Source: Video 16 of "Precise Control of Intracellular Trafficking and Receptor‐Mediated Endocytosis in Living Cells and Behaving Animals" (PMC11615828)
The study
The authors build a tool in which a chemical or light makes two protein tags bind each other, so that chosen vesicles or granules carrying one tag can be linked to cytoskeletal tracks carrying the other. They test it in cultured cells and in worms.

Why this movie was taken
It is part of the tests of specificity. The cells are most likely COS7, as in the companion experiments; the movie's own full caption was not available. Green is PCM1F2-mNeon-FKBP, marking centriolar satellites and carrying the FKBP tag. Red is TGN38-mCh, marking post-Golgi vesicles, without FKBP. Microtubules should carry the partner tag (EMTB-CFP-FRB, not displayed). Rapamycin (100 nM) makes FKBP and FRB bind; its time of addition is not printed. Top row green, bottom row red; left, cell with boxed region; middle, the box enlarged; right, computed tracks of the spots in it, probably coloured by mean speed (no key is shown). The clock runs 0 to 180 s, about 2.5 s per frame. Scale bars 10 µm (left) and 5 µm (middle).

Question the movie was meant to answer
How do the tagged green spots and the untagged red spots each move over the recording, and do the two differ?

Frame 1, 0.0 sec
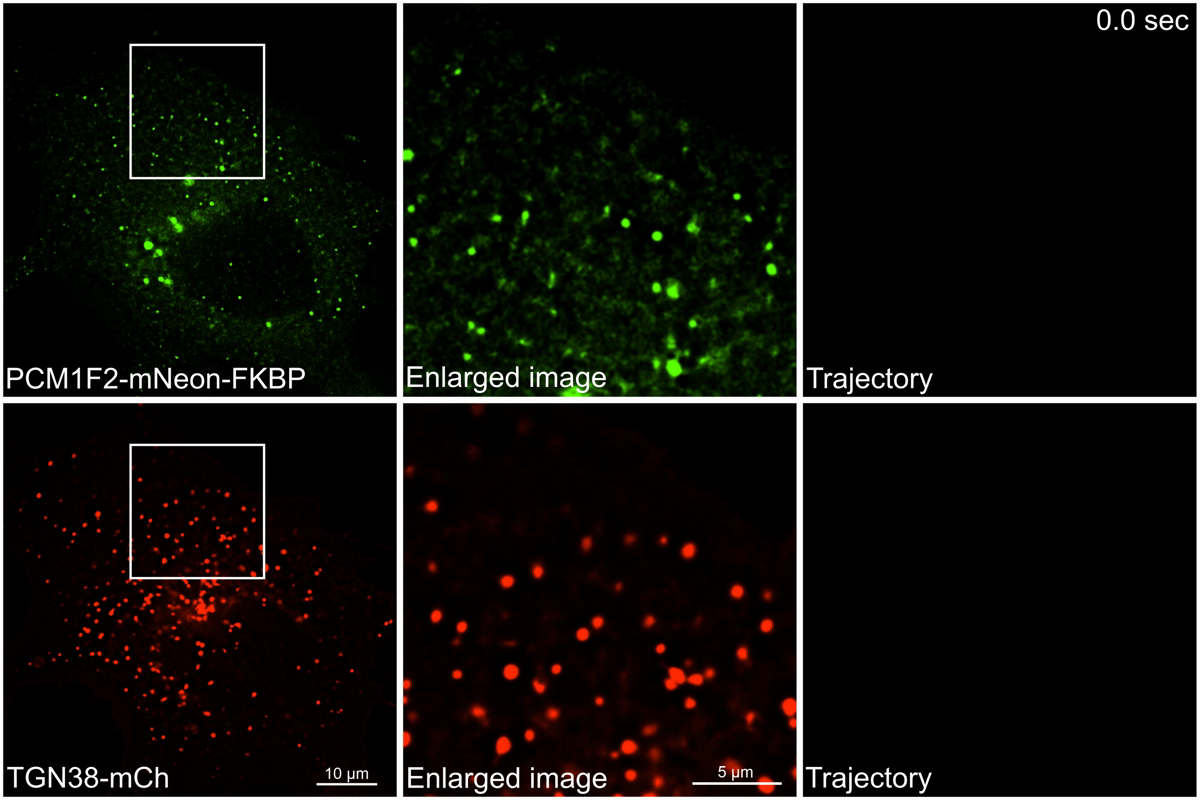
The cell carries two cargo populations that normally share one microtubule network. Centriolar satellites, marked by PCM1F2-mNeon-FKBP, are membraneless protein granules; in other work, dynein carries them toward the centrosome, with pauses, reversals and diffusion between runs. Post-Golgi vesicles, marked by TGN38-mCh, are membrane carriers; TGN38 cycles between the trans-Golgi network and the plasma membrane, and such carriers use kinesins and dynein. Only the satellites carry FKBP, so rapamycin should crosslink them to EMTB-FRB on microtubules, probably holding them against their motors' pull. TGN38 vesicles are the internal control: if they keep moving on the same tracks, the tether is selective and has not simply blocked traffic.

At this moment both populations are well dispersed. Satellites form a few large clusters beside the dark nucleus, probably near the centrosome, and many small granules reach the periphery above a faint cytoplasmic haze, perhaps unassembled PCM1F2 or tiny granules. TGN38 vesicles crowd next to the nucleus, likely around the Golgi, and spread outward as discrete spots. In the boxed peripheral region the two largely occupy different positions, as expected of separate compartments. A single frame shows no motion, the tracks are still empty, and whether rapamycin has already acted cannot be told.

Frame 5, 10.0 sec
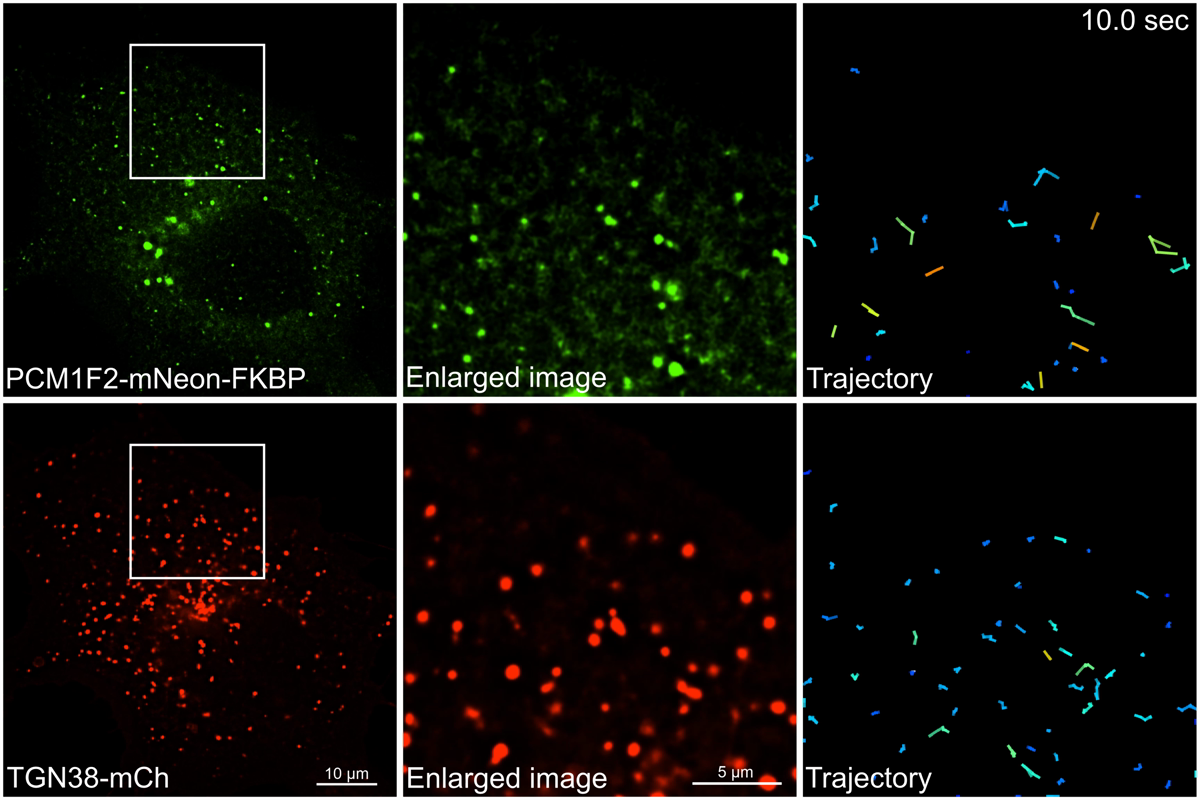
Both populations already contain movers, and the tagged satellites are if anything the livelier one. The larger peripheral satellites mostly shift little, but smaller ones give many steps of about 1 µm in 2.5 s (roughly 0.4 µm/s), fast enough for motor runs. Some of these tracks end after a single step, so the software may have joined neighbouring dim granules as they faded in and out of the haze.

Most TGN38 vesicles only jitter, as carriers often do between motor engagements. One clearly travels: a large vesicle leaves a cluster within the first 2.5 s and covers about 4 µm in 10 s, away from the nucleus, in uneven steps of up to 1.6 µm (near 0.65 µm/s) with near-pauses between. It is drawn into a teardrop with a thin process pointing ahead, which ends in a small bulb by 10 s. Motors probably pull the membrane's leading end along a microtubule while the vesicle body lags, so the tracks are usable.

Nothing so far suggests that the satellites are more restrained than the untagged vesicles. Ten seconds is too short to judge tethering.

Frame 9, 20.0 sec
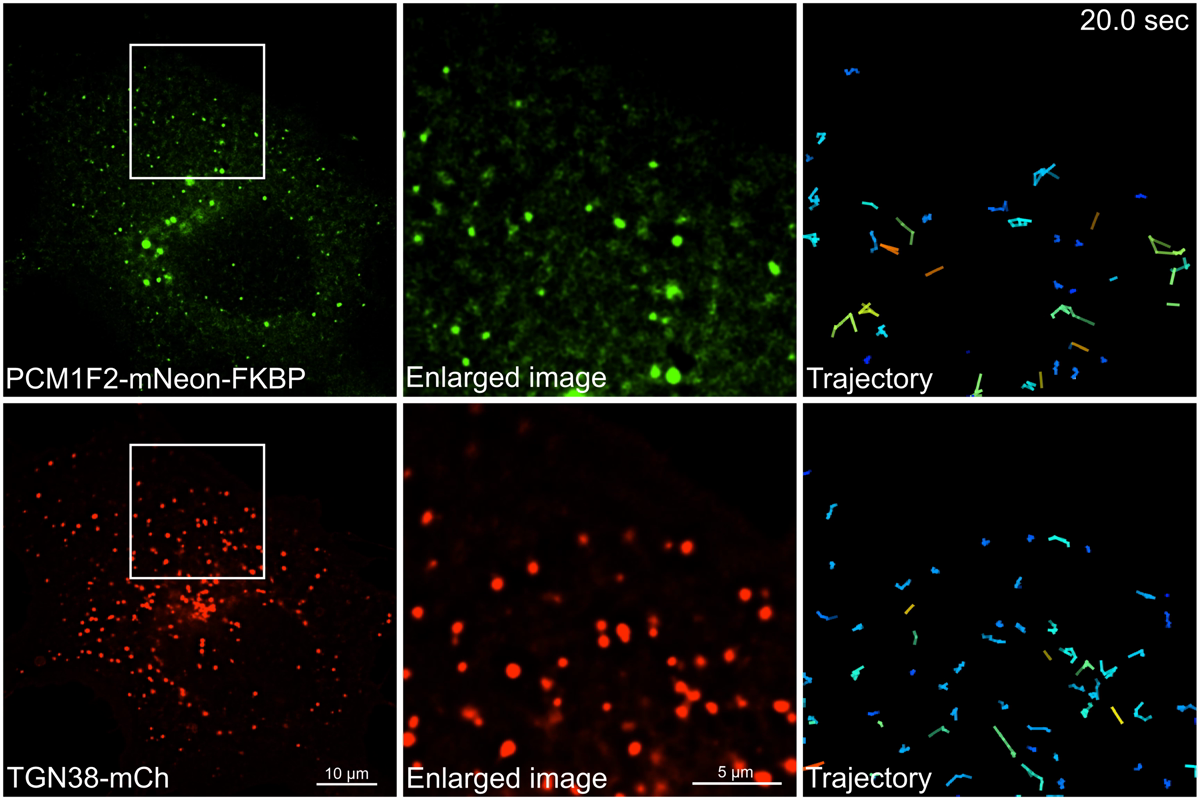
Motor transport of the untagged cargo is working here. A small TGN38 carrier separates from the leading tip of the teardrop vesicle, moves about 2 µm in 5 s (roughly 0.4 µm/s), then halts beside another vesicle, where it stays to the end of the interval. A microtubule motor probably drove this run-and-stop. The larger vesicle stays behind, so the bulb at its tip was either a bud that pinched off or a small carrier that had only been touching it. Nearby, a compact group of vesicles loosens, while most others only jitter.

The satellites are mixed. The largest, including a bright pair, hardly move, which ordinary pausing or the drag on a large granule could explain. Another prominent one holds still, then appears to jump about 1.4 µm in one 2.5 s step (near 0.55 µm/s) onto a dim neighbour and stays there, as if a motor briefly engaged. Among small satellites, the tracks add steps near 1 µm, one doubling back on itself; this could be a motor reversal, or links swapped between dim neighbours. Satellites as a group are therefore not more restrained than TGN38 vesicles.

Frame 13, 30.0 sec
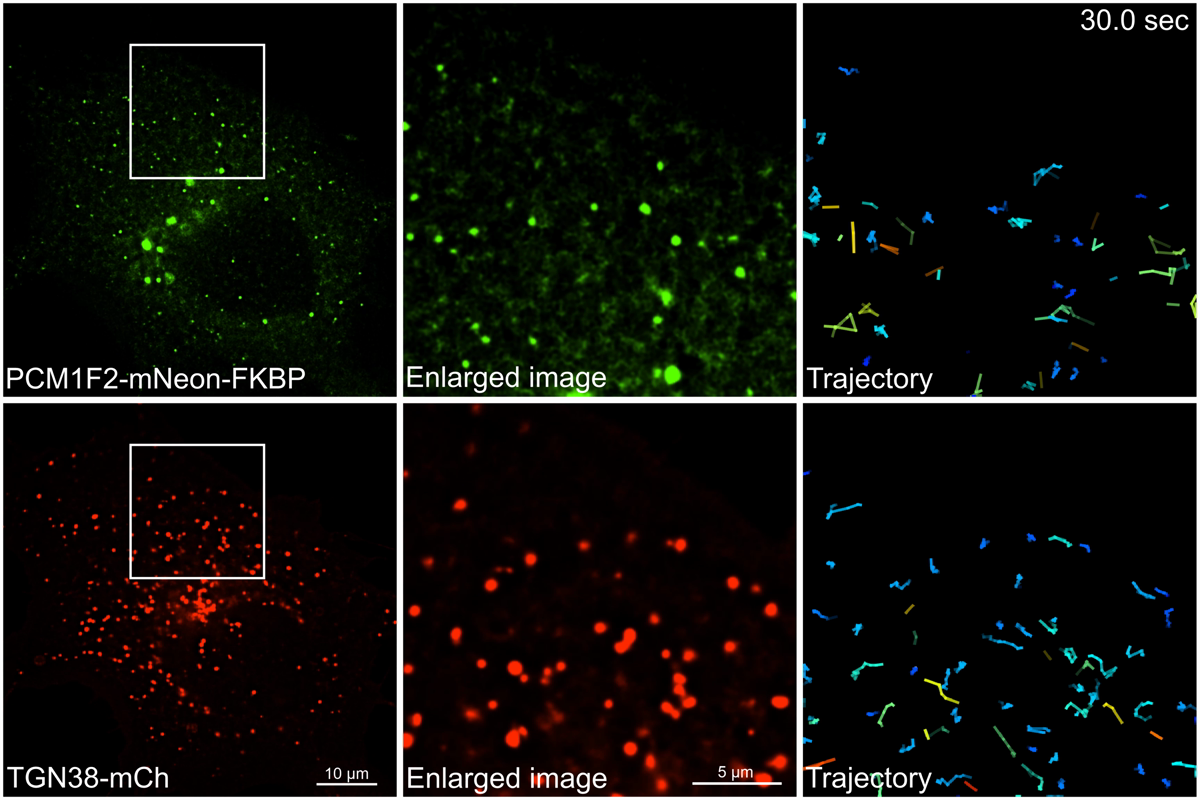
TGN38 vesicles still have working motors and usable tracks. One peripheral vesicle that had been almost still starts slowly, makes its largest step of about 0.9 µm in 2.5 s (near 0.4 µm/s), then slows and stops about 2 µm from where it began. This run and pause of a whole, large vesicle suggests that motors engaged and then stalled or let go. Another vesicle closes about 0.6 µm onto a neighbour and stays against it, still two-lobed. That could be docking or simply overlap, but is not evident fusion. Most other vesicles jitter.

Large satellites can run as well. Most of the brightest hold position, but one prominent granule elongates, then travels about 1.9 µm sideways by 30 s, including a step of about 1 µm, at a pace much like the TGN38 run. It stays bright and distinct throughout, so this is not a linking error; dynein or a kinesin probably pulled it. Small satellites add a few steps of about 1 µm, and several of those tracks end after one or two steps as the granule dims, so I still doubt those. A still satellite is therefore probably one that is pausing, and selective restraint is not supported here.

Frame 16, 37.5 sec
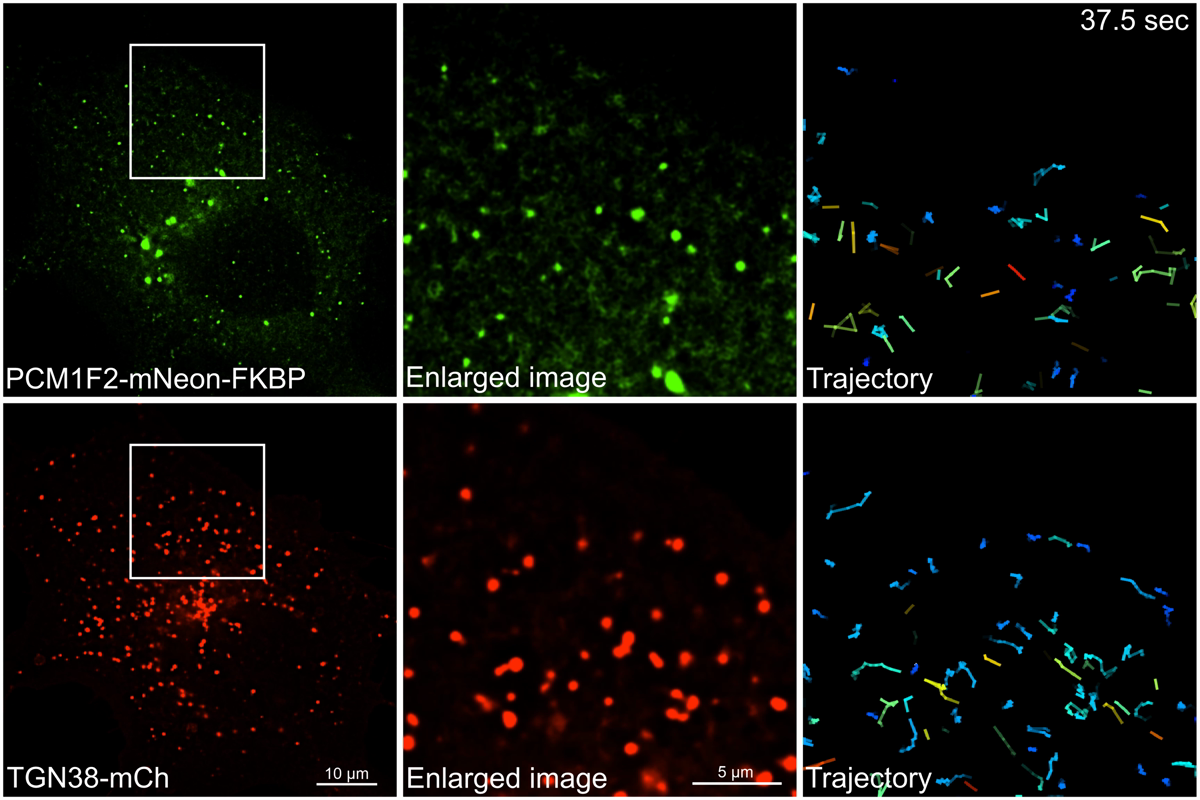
TGN38 vesicles continue to pause and restart, so their motors still work on these tracks. The vesicle nearest the cell edge, which I described as having stopped, makes another step of about 0.9 µm outward within 2.5 s and then halts, so that stop was only a pause. Deeper in, a small carrier crosses beside a larger, nearly stationary vesicle and emerges on its other side, covering about 1.5 µm in 7.5 s. It probably passed it rather than fusing. Another vesicle appears to leave a cluster and ends up overlapping a small neighbour, again without clear fusion.

Most large satellites shift by only about half a micrometre or less. The biggest one moves about that far early on, elongates, then stays put, perhaps a deforming or overlapping granule with some slack rather than a rigidly fixed one. Small satellites gain new fast links, including the fastest-looking so far (about 1.3 µm in one step), but these do not continue and remain doubtful. Selective tethering is still plausible, not shown.

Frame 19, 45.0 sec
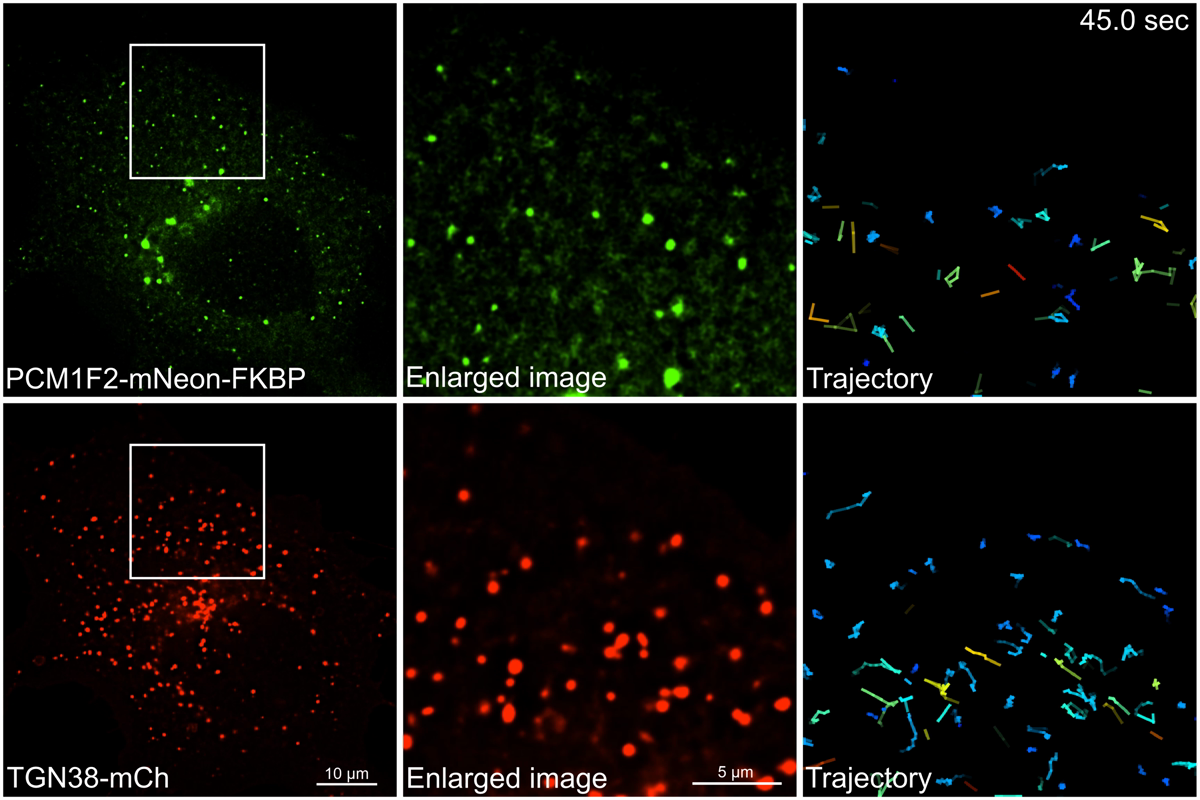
TGN38 carriers keep separating and moving, so untagged membrane traffic remains active. Beside one large, stationary vesicle, two small carriers come apart: one moves about 1 µm away in the last 2.5 s, while the other stays close. A two-lobed vesicle also resolves into two bodies, and the larger then appears to jump about 1.5 µm to a neighbouring cluster (near 0.6 µm/s). Motors probably drive these short runs. The separations may be fission, but carriers that merely overlapped would look the same.

Most prominent satellites still shift little. The largest becomes rounder as a small granule appears at its edge, so its earlier elongation was more likely overlap than deformation. Its smaller companion holds position until 42.5 s, then is gone, with a similar spot about 1.8 µm away. This could be a motor run or escape from a tether, but the tracks do not link the two, and a granule entering focus is equally possible. Selective restraint remains unproven.

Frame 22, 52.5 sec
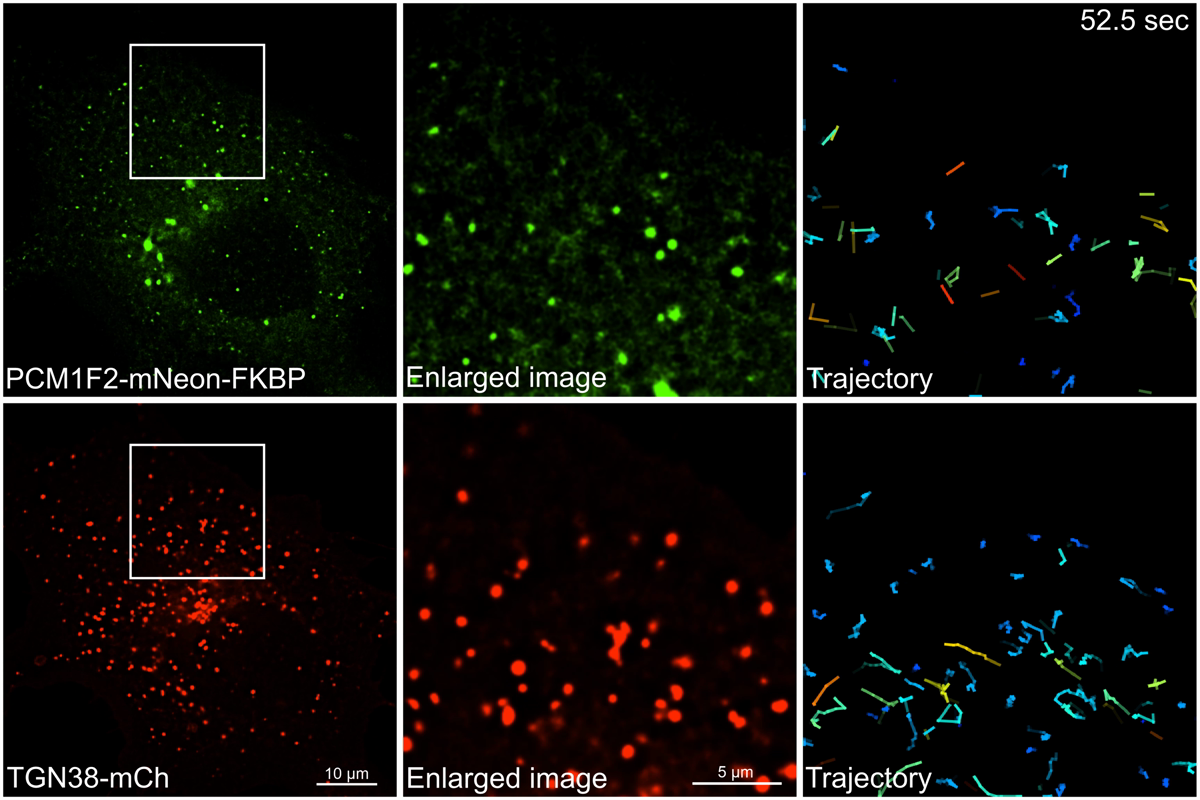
TGN38 vesicles are being brought together as well as apart. One member of a close pair elongates, then moves about 1 µm in 2.5 s into a neighbouring cluster, while its partner stays near its starting place. The cluster tightens into a branched, continuous-looking group, probably by motor-driven encounter and contact; fusion would look similar at this resolution. Nearer the cell edge, a small carrier separates by about 0.7 µm from a nearly stationary vesicle.

The largest peripheral satellite now creeps inward by about 0.8 µm over 7.5 s (roughly 0.1 µm/s) while a neighbour holds still, so this is not whole-cell drift. Weak dynein pull or movement of the microtubule beneath it could explain this. Another satellite reappears where a slow track had been empty at 45 s; if it is the companion I called gone, a brief focus loss is likelier than escape. New fast satellite links are still mostly single steps and doubtful. Selective restraint remains unproven.

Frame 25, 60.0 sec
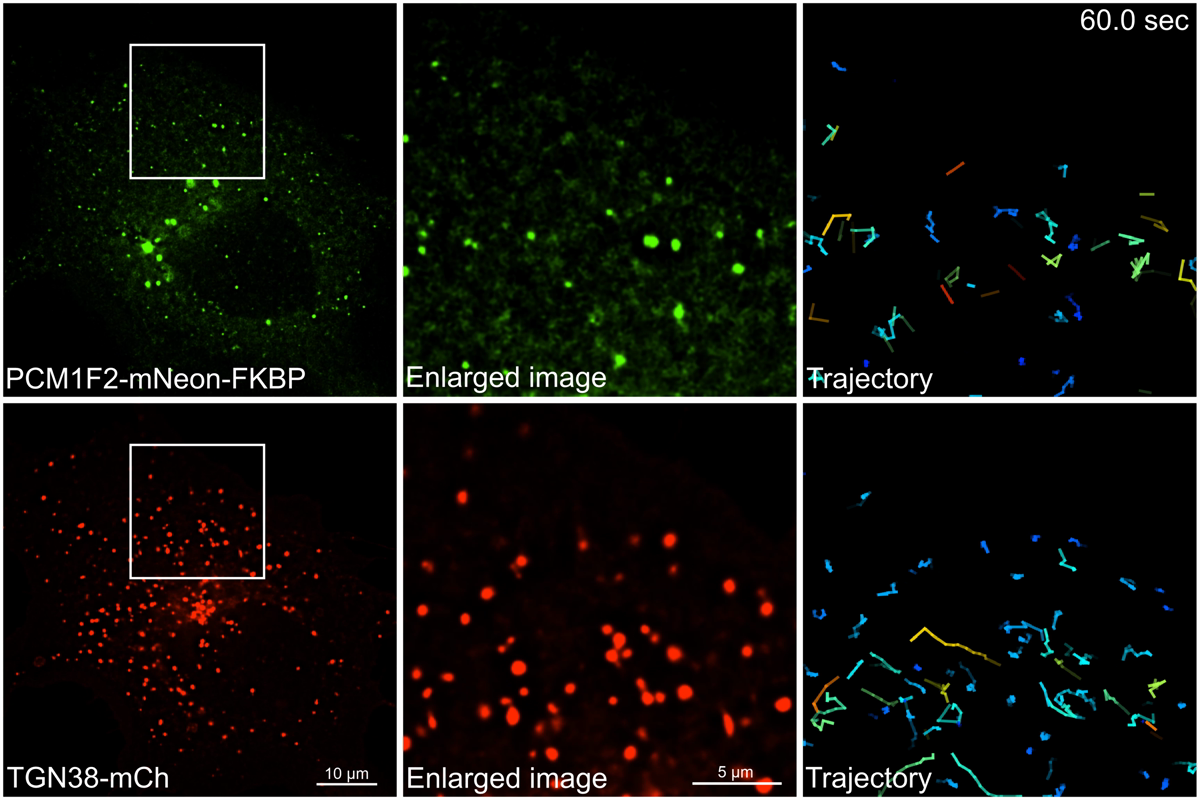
TGN38 vesicles show a sustained run. One small two-lobed carrier travels another 2 µm or so, mainly sideways, in 7.5 s (about 0.3 µm/s), extending a linked path about 5 µm long, then resolves into two nearby spots. That persistence implies motor transport along usable microtubules; the final separation may be fission or two carriers parting. The branched cluster loosens into distinct round bodies, so its earlier continuity was contact or overlap rather than fusion.

The satellites are clearly not held as a group. The largest one, which had been creeping inward, keeps going, leaves the boxed region by about 55 s and stops about 1.4 µm further toward the nucleus, as slow dynein transport would predict. Two others deep in the box stay within about 0.3 µm, while one nearer the right side is displaced about 1 µm and largely returns, adding to a fan-shaped track. Such bounded excursions suit a granule on a flexing microtubule, although motor reversal is possible. One small satellite has a linked fast path of two or more steps, weakening my blanket doubt about fast tracks. If anything, satellites move more from frame to frame than TGN38 vesicles do.

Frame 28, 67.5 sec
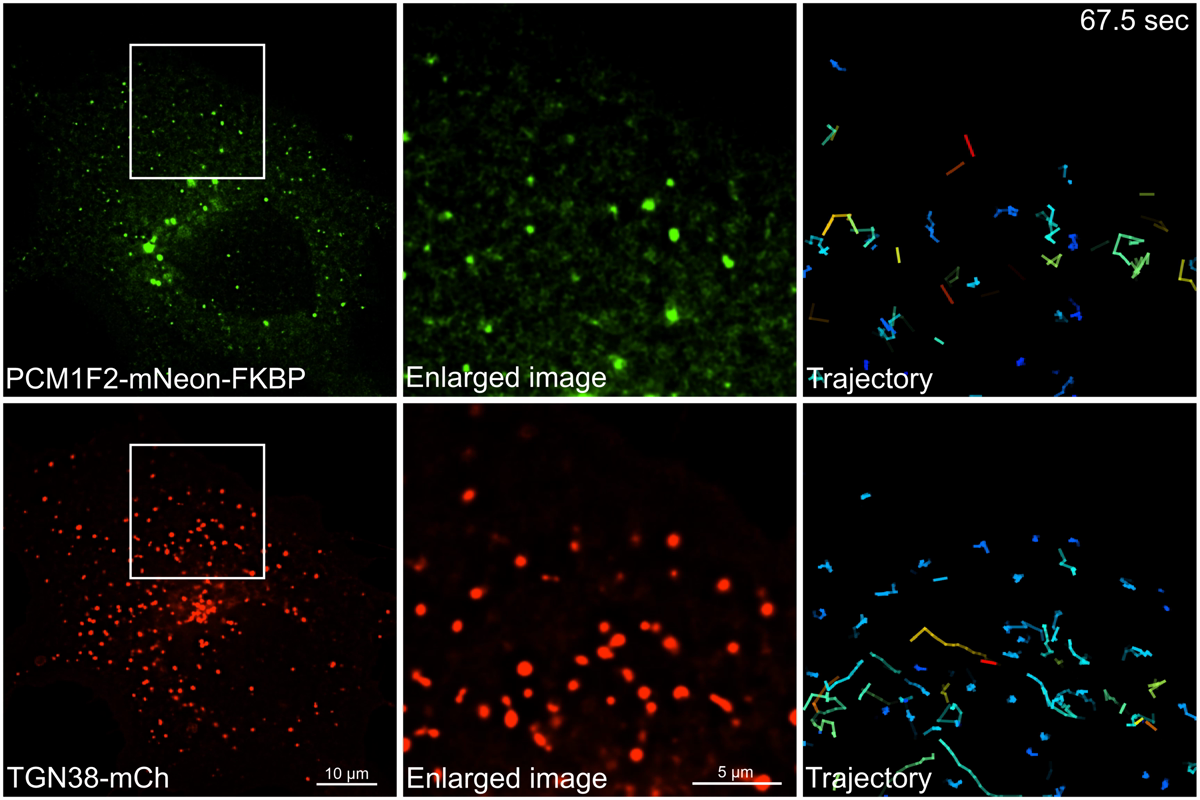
TGN38 carriers keep leaving stationary neighbours, so motors are still moving untagged membrane. From the branched cluster, one vesicle first draws the group into a chain, then pulls clear, covering about 1.3 µm in 5 s and moving fastest in the last step, as if motor pull overcame contact with its neighbours. A dim, two-lobed carrier moves away from a nearly fixed vesicle by almost 2 µm in 7.5 s (about 0.25 µm/s); it may have budded there or only been passing.

The satellites again count against a rigid hold. In the bright pair, one member appears to resolve into two granules: one moves about 2 µm toward the cell edge, slowing as it goes, while the other closes on its partner until the two can no longer be separated. Motors could explain this, as could overlapping granules parting; fission or fusion is unproven. Other large satellites end within about 0.7 µm of where they began, some after a larger excursion. Free, intermittent motor transport explains this mixture without any tether.

